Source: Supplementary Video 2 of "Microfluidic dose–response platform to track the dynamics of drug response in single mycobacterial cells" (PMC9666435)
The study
The authors build a microfluidic device in which a flexible membrane gently holds bacteria as a monolayer against a coverslip, and a dilution tree feeds five groups of chambers with different drug concentrations, for time-lapse imaging of mycobacteria.

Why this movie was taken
It tests the platform on Mycobacterium smegmatis carrying GyrA fused to mCherry at its chromosomal locus; GyrA is part of DNA gyrase, the target of moxifloxacin. Five panels show five microchambers side by side. The leftmost gets no drug; the other four get a pulse peaking at about 1, 2.7, 4.1 or 5 times the MIC (50 ng/mL); their left-to-right order is not certain. Protocol: drug-free medium for 6 h, moxifloxacin pulse for 12 h (no drug in the left panel), then drug-free medium. Phase contrast and mCherry are combined; the colours are probably blue for phase contrast and magenta for mCherry. Images were taken about every 20 min; printed clock (h:min) 00:00 to 24:00. Scale bar 10 µm.

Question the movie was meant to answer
How do microcolony growth and GyrA-mCherry fluorescence behave over time in each chamber, and do they differ with drug concentration?

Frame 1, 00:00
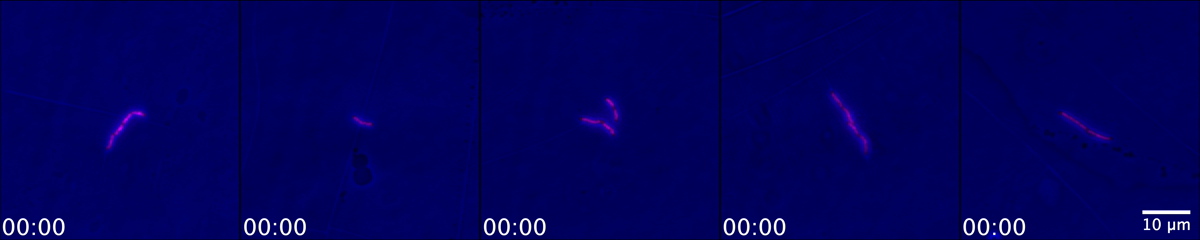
Each chamber starts with one to a few *Mycobacterium smegmatis* rods, the founders of microcolonies held as a monolayer under the membrane. Mycobacteria grow by adding wall at their poles, divide roughly every three hours in rich medium, and often stay attached after septation. Their DNA gyrase, a GyrA2GyrB2 tetramer, cuts both DNA strands, passes another duplex through and reseals the break, removing the positive supercoils that build up ahead of replication and transcription. Moxifloxacin traps gyrase on the cut DNA, so it can stall forks, cause double-strand breaks, induce the SOS response and block division. Because GyrA-mCherry replaces the native copy at its own locus, its signal reports how much target the cell holds and where. The experiment asks how growth and that signal change with dose.

No cell has met the drug yet, so differences between chambers are starting variation. In the no-drug chamber, GyrA-mCherry forms a beaded line that fades at the tips, as expected for an enzyme bound to nucleoids. That bent rod, about 11 µm long, is probably two or more attached cells, as are the long rods in the two rightmost chambers. The second chamber holds one short cell, about 4 µm, probably recently divided, and the third a small angled cluster, consistent with the snapping apart of mycobacterial daughters.

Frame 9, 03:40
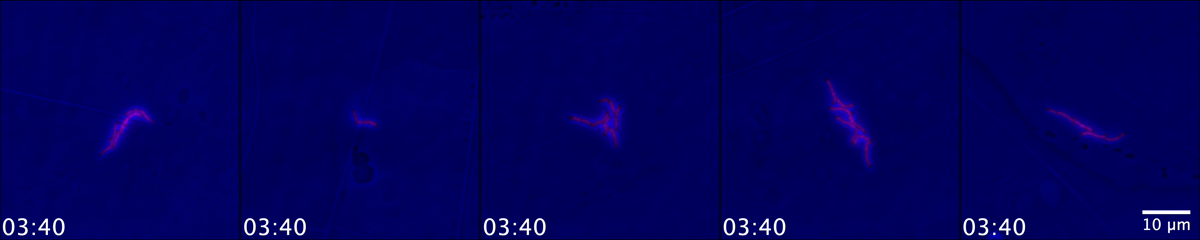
All five microcolonies are growing before any drug arrives, and the offset, side-by-side cells that appear support the earlier guess that the long rods were chains. In the no-drug chamber, cells are already lying alongside each other at the bend and near the lower end by 02:00. Probably, new poles left facing each other after division elongate and slide past their neighbours, because the membrane keeps them in one layer. The fourth chamber makes the same staggered pattern while lengthening from about 14 to 20 µm, and the fifth goes from about 11 to 16 µm. The short founder in the second chamber becomes kinked by 03:40, probably two daughters snapping apart at a new septum.

GyrA-mCherry dims in the no-drug cells, mostly by 02:00, and its beads become less distinct. Without drug, this cannot reflect gyrase trapping; dilution by growth, adaptation to fresh medium or photobleaching could each explain it.

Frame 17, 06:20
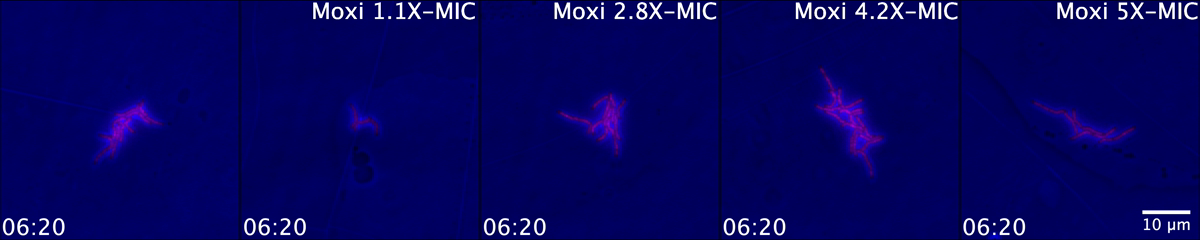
All five microcolonies are still growing and dividing as the pulse begins, so moxifloxacin will meet actively growing cells. The dose labels, on by 06:00, settle the chamber order: no drug, then 1.1, 2.8, 4.2 and 5× MIC. In the 4.2× chamber, the colony lengthens from about 20 to 25 µm; cells splay into V-shaped pairs, and a new arm emerges beside the uppermost rod by about 05:00. Probably a daughter has separated at a septum and its new pole is elongating past its sister. The 5× colony extends from about 17 to 21 µm, the 1.1× founder's kinked pair gains a third arm, and the no-drug colony thickens into several side-by-side cells.

GyrA-mCherry still runs along cell bodies and leaves the tips dark, consistent with a nucleoid-associated enzyme. It looks brighter in the crowded 4.2× centre, but packed neighbours add light there, and the rise starts before the drug. No drug response is visible after only 20 minutes, as expected while the concentration is probably still building.

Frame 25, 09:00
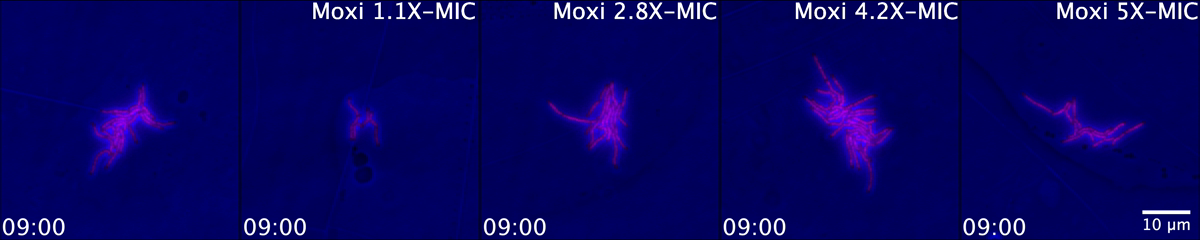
Nearly three hours into the pulse, growth has not stopped at any dose, so bound moxifloxacin, if present, has not yet halted elongation. Every colony, drugged or not, gains roughly 60-90% in area from 06:20, close to one doubling, as expected for a division time of about three hours. The no-drug colony lengthens from about 17 to 22 µm, the 4.2× colony from 25 to 30 µm and the 5× colony from 21 to 26 µm, with no dose ranking.

In the 4.2× colony, elongating cells slide between neighbours: the gaps near its lower end are largely filled by 07:20, and the middle is packed with parallel rods by 08:40. Some of these are probably daughters of divisions under way when the drug arrived. Mycobacterial poles can keep adding wall while gyrase damage stalls replication and SOS blocks septation, so this growth could hide early injury; packing prevents a reliable test for filaments.

GyrA-mCherry brightens in every chamber, including the undrugged one, so most of this is not yet a drug response. The rise is steepest in the sparse 5× colony, which crowding explains poorly. Tips remain dark, consistent with nucleoid-bound enzyme.

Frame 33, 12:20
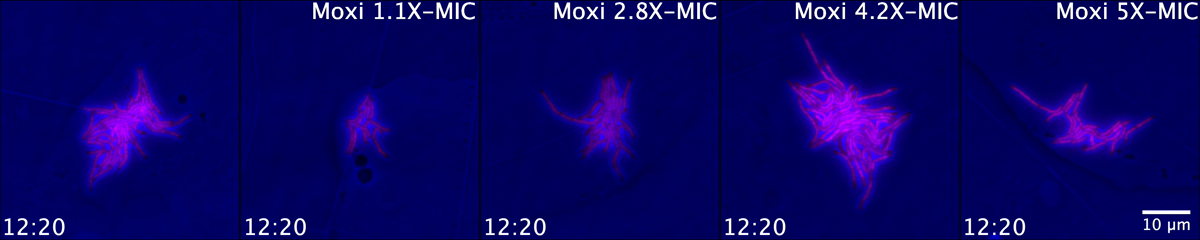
Six hours into the pulse, growth continues at every dose, but the 2.8× colony is the first to slow and cells at 4.2× MIC are starting to look like filaments. Since 09:00 the no-drug, 1.1× and 4.2× colonies have roughly doubled in area and the 5× colony has gained about three quarters, whereas 2.8× has gained only about 40%, so slowing does not begin at the highest dose. The 4.2× colony extends from about 30 to 38 µm, and from about 11:00 long, smooth rods bow and loop through its interior. Probably SOS-type signalling, which moxifloxacin induces in *M. tuberculosis* (PMC7911356), blocks septation while the poles keep adding wall, so trapped cells buckle. Attached chains under compression could look similar.

GyrA-mCherry brightens in the 4.2× centre and in the exposed arms at 4.2× and 5×, which crowding explains poorly. One possibility is that gyrase inhibition relaxes DNA, since relaxation raises gyrase expression in mycobacteria (PMC4770202); protein accumulating while division lags is another. However, the dense no-drug centre brightens too. At 2.8× the signal falls from its 09:00 level just as growth slows, the opposite of what slower dilution predicts, so it does not follow dose simply.

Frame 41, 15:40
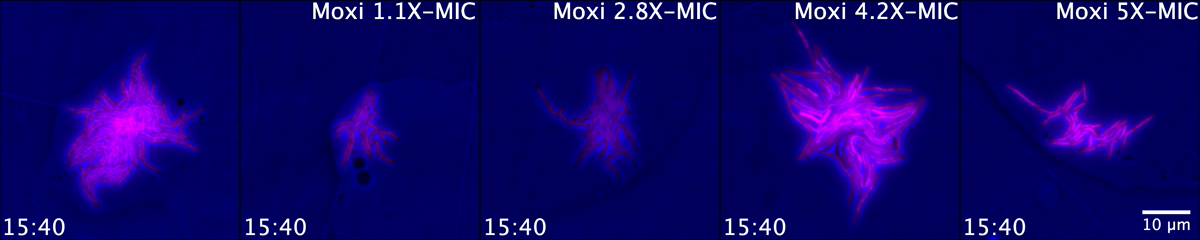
Nearly ten hours into the pulse, growth finally separates drugged from undrugged cells, though not in strict dose order. The no-drug colony keeps expanding, from about 26 to 34 µm top to bottom, as short rods fill its gaps in parallel files. The 1.1× colony also enlarges, from about 14 to 19 µm, but those at 2.8× and 5× gain only 1-2 µm. The 4.2× colony spreads until about 14:40, then nearly stops. Probably, damage from trapped gyrase has accumulated until cells can no longer support polar elongation, a delayed effect rather than an immediate block.

At 4.2×, long, smooth cells curve through the interior, whereas the equally crowded undrugged cells stay short. That strengthens the case for filamentation, although hidden septa cannot be excluded. Rods at 5× stay mostly short and straight, so filament formation is not ranked by dose either.

GyrA-mCherry brightens in the sparse 5× cells until about 13:20, then levels off, favouring more protein per cell there; the bright undrugged centre probably reflects stacked or overlapping cells. The signal keeps falling in the nearly arrested 2.8× colony, so slower dilution alone cannot explain it, and at 1.1× it passes its maximum near 14:20. At 4.2×, one bent interior cell begins to outshine its neighbours from about 15:00.

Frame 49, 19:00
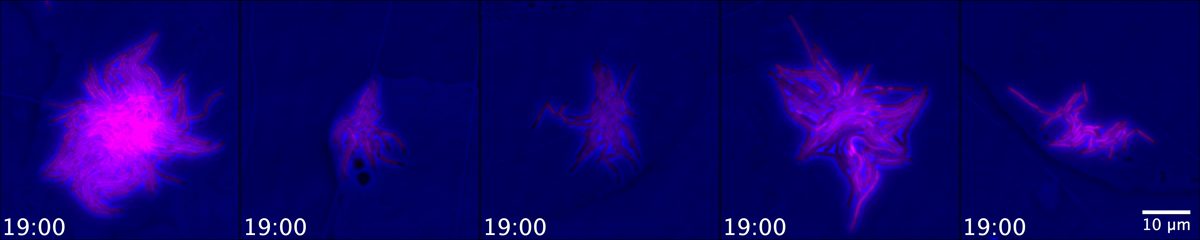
By the end of the pulse, growth has stopped at 5× MIC and nearly stopped at 2.8× and 4.2×, which add only about a tenth in area, but 1.1× cells still elongate slowly. That colony extends from about 19 to 22 µm, mainly as long edge cells reach outward, while the undrugged colony spreads from about 31 to 39 µm across. Its fresh files of short rods show that nutrients are available, so the slowing is probably gyrase damage. Daughters still separate: the end cell at 5× swings around a sharp hinge by 16:00 and the 2.8× side arm by 16:20, probably late snapping at septa built earlier.

GyrA-mCherry now falls in the 4.2× and 5× cells, clearly by 18:20, joining the lower doses. Without growth, dilution cannot explain this; failing synthesis, proteolysis, leakage or bleaching could. At 4.2×, the bright interior cell saturates by about 16:00, looks swollen at one end, then vanishes between 17:40 and 18:20, leaving a pale gap between intact neighbours. It probably lysed. The undrugged centre brightens while its edge cells stay dim, supporting cell stacking over more gyrase per cell.

The drug labels disappear by 18:20; one hour is too short to distinguish death from slow recovery.

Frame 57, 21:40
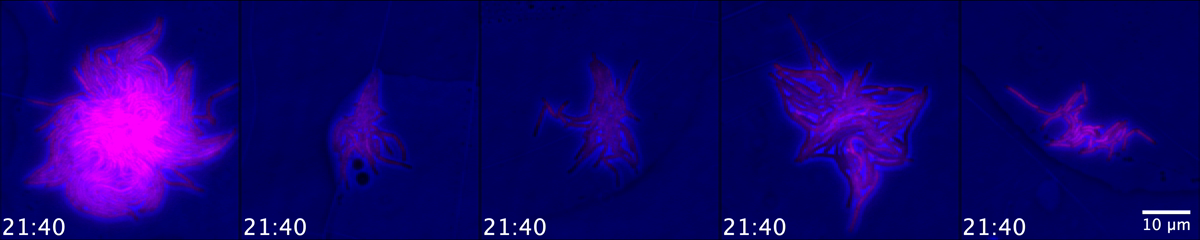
Nearly four hours after the pulse, longer than a typical division time, the 4.2× and 5× colonies remain arrested, but edge cells at 1.1× and 2.8× MIC still creep outward. At 1.1×, the lowest tip advances about 2 µm, or 0.7 µm per hour, against about 1.5 µm per hour for elongation of untreated *M. smegmatis* cells (PMC6761567), and neighbouring edge cells bend as they lengthen. At 2.8×, a new tip appears at the hinge of the kinked arm, probably a pole growing past its sister. This continues slow growth rather than showing a clear restart. Moxifloxacin binds gyrase reversibly, so simple inhibition should ease as drug washes out; arrest at the higher doses probably reflects unrepaired DNA breaks, though retained drug or slow recovery remains possible.

GyrA-mCherry falls gradually in all four drugged colonies, and the advancing 1.1× tips carry little of it, as expected where wall extends beyond the nucleoid. The remaining rods keep their shapes; failing synthesis with protein turnover probably contributes, but leakage and bleaching remain possible.

Undrugged cells push outward as curved, parallel files, spreading from about 39 to 45 µm across, and beside the lower lobe a second rod extends toward its neighbour. The saturated centre widens as cells blur together, consistent with growing stacks, so its brightness cannot report gyrase per cell.

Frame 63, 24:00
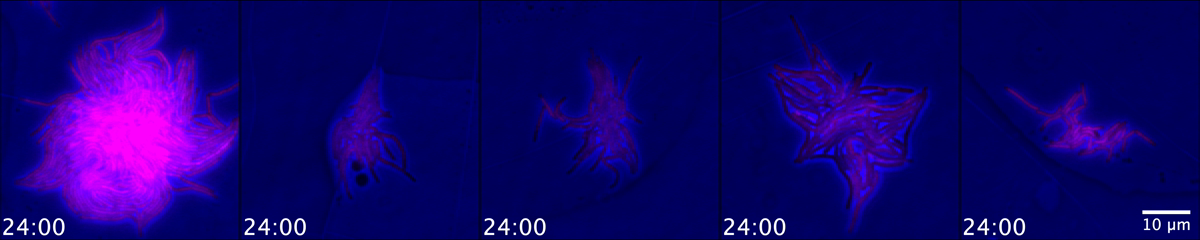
Six hours after the pulse, recovery differs between the lower and higher doses: 1.1× and 2.8× cells are still slowly elongating, while the 4.2× and 5× outlines are unchanged. At 1.1×, the lowest tip advances another 2 µm or so and two side cells lengthen until they cross; at 2.8×, the new tip at the hinge of the arm extends and other edge tips move slightly. No drugged colony returns to the undrugged pace or makes fresh files of short rods, so growth continues with little sign of renewed division. With roughly two normal division times passed, lasting damage such as unrepaired breaks looks more likely at 4.2× and 5× than lingering inhibition, though only longer recovery or viability tests could tell dead cells from dormant ones. GyrA-mCherry fades further in all four drugged colonies, while 5× cells keep the most visible signal; there is still no wholesale lysis.

The undrugged colony spreads from about 43 to 48 µm top to bottom, including a rod newly protruding at its lower edge. Its edge rods lengthen and fill the notches between lobes; the panel border hides some spread.

Overall, every dose slowed growth after a delay and only the two higher doses left it fully arrested, but GyrA-mCherry did not rank with dose, and one colony per dose cannot separate drug effect from colony variation.

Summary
*M. smegmatis* rods elongate at their poles, divide and slide past attached sisters, while gyrase relieves the DNA supercoils that replication and transcription create. All five microcolonies grew before the pulse (00:00–06:00), and GyrA-mCherry marked cell bodies but spared the tips, consistent with nucleoid-bound enzyme. Moxifloxacin traps gyrase on cut DNA, yet colonies kept enlarging at every dose through 12:20, with 2.8× slowing first. Probably, poles kept adding wall while damage built up and the drug was still rising; long, bowed cells at 4.2× MIC suggest blocked division. Growth then failed: nearly at 2.8× and 5× by 15:40 and at 4.2× soon after. Cells at 1.1×, and to a lesser extent 2.8×, kept elongating slowly to 24:00, while 4.2× and 5× stayed fixed. GyrA-mCherry rose, then fell, in every drugged colony. One bright 4.2× cell probably lysed by 18:20, but most rods persisted. The undrugged colony kept spreading to about 48 µm, its bright centre probably several cell layers deep, which points to drug damage rather than starvation as the cause of arrest.

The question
Partly answered. Growth differs clearly between drug and no drug: by 19:00 only the undrugged colony expands at full pace. The size of a colony does not rank with dose. The 4.2× colony became the largest drugged one, but it began from a long, probably multicellular founder, whereas 1.1× began from one short cell. Relative growth after the pulse does separate low from high dose: from 19:00 to 24:00, 1.1× and 2.8× gain roughly 15–25% in area, 4.2× and 5× almost nothing. GyrA-mCherry does not rank with dose: it peaks near 09:00 at 2.8×, about 14:20 at 1.1×, and between about 13:00 and 16:00 at 4.2× and 5×, then falls. Crowding, stacking and possible bleaching confound brightness, and one colony per dose cannot give a dose–response. Arrest cannot be equated with death.

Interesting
First, growth continued for six hours or more of exposure, even at 5× MIC, whereas nalidixic acid, another quinolone, stopped *M. smegmatis* soon after addition (PMC6761567). Polar elongation may outlast gyrase damage, or the drug may arrive slowly. I am confident of the delay, not its cause. A fluorescent tracer would time delivery; a RecA or SOS reporter with a septum marker would time damage and division block.

Second, GyrA-mCherry rose in sparse 5× arms, then faded as growth stopped, and at 2.8× it faded earlier, as that colony slowed first. Supercoiling-sensitive gyrase induction (PMC4770202) followed by protein turnover could explain this, as could slower dilution and then bleaching without renewal. Confidence is moderate for the pattern, low for the mechanism. Compare an unrelated mCherry fusion, *gyrA* mRNA and varied illumination.

Third, 1.1× cells kept lengthening at about 0.7 µm per hour after the pulse, with tips poor in GyrA-mCherry and little sign of new division. They could be filaments still repairing breaks, or survivors recovering slowly. Confidence is good for the growth, low for its meaning with one colony. Replicates, longer washout, viability dyes, a septum marker and repair mutants would test it.

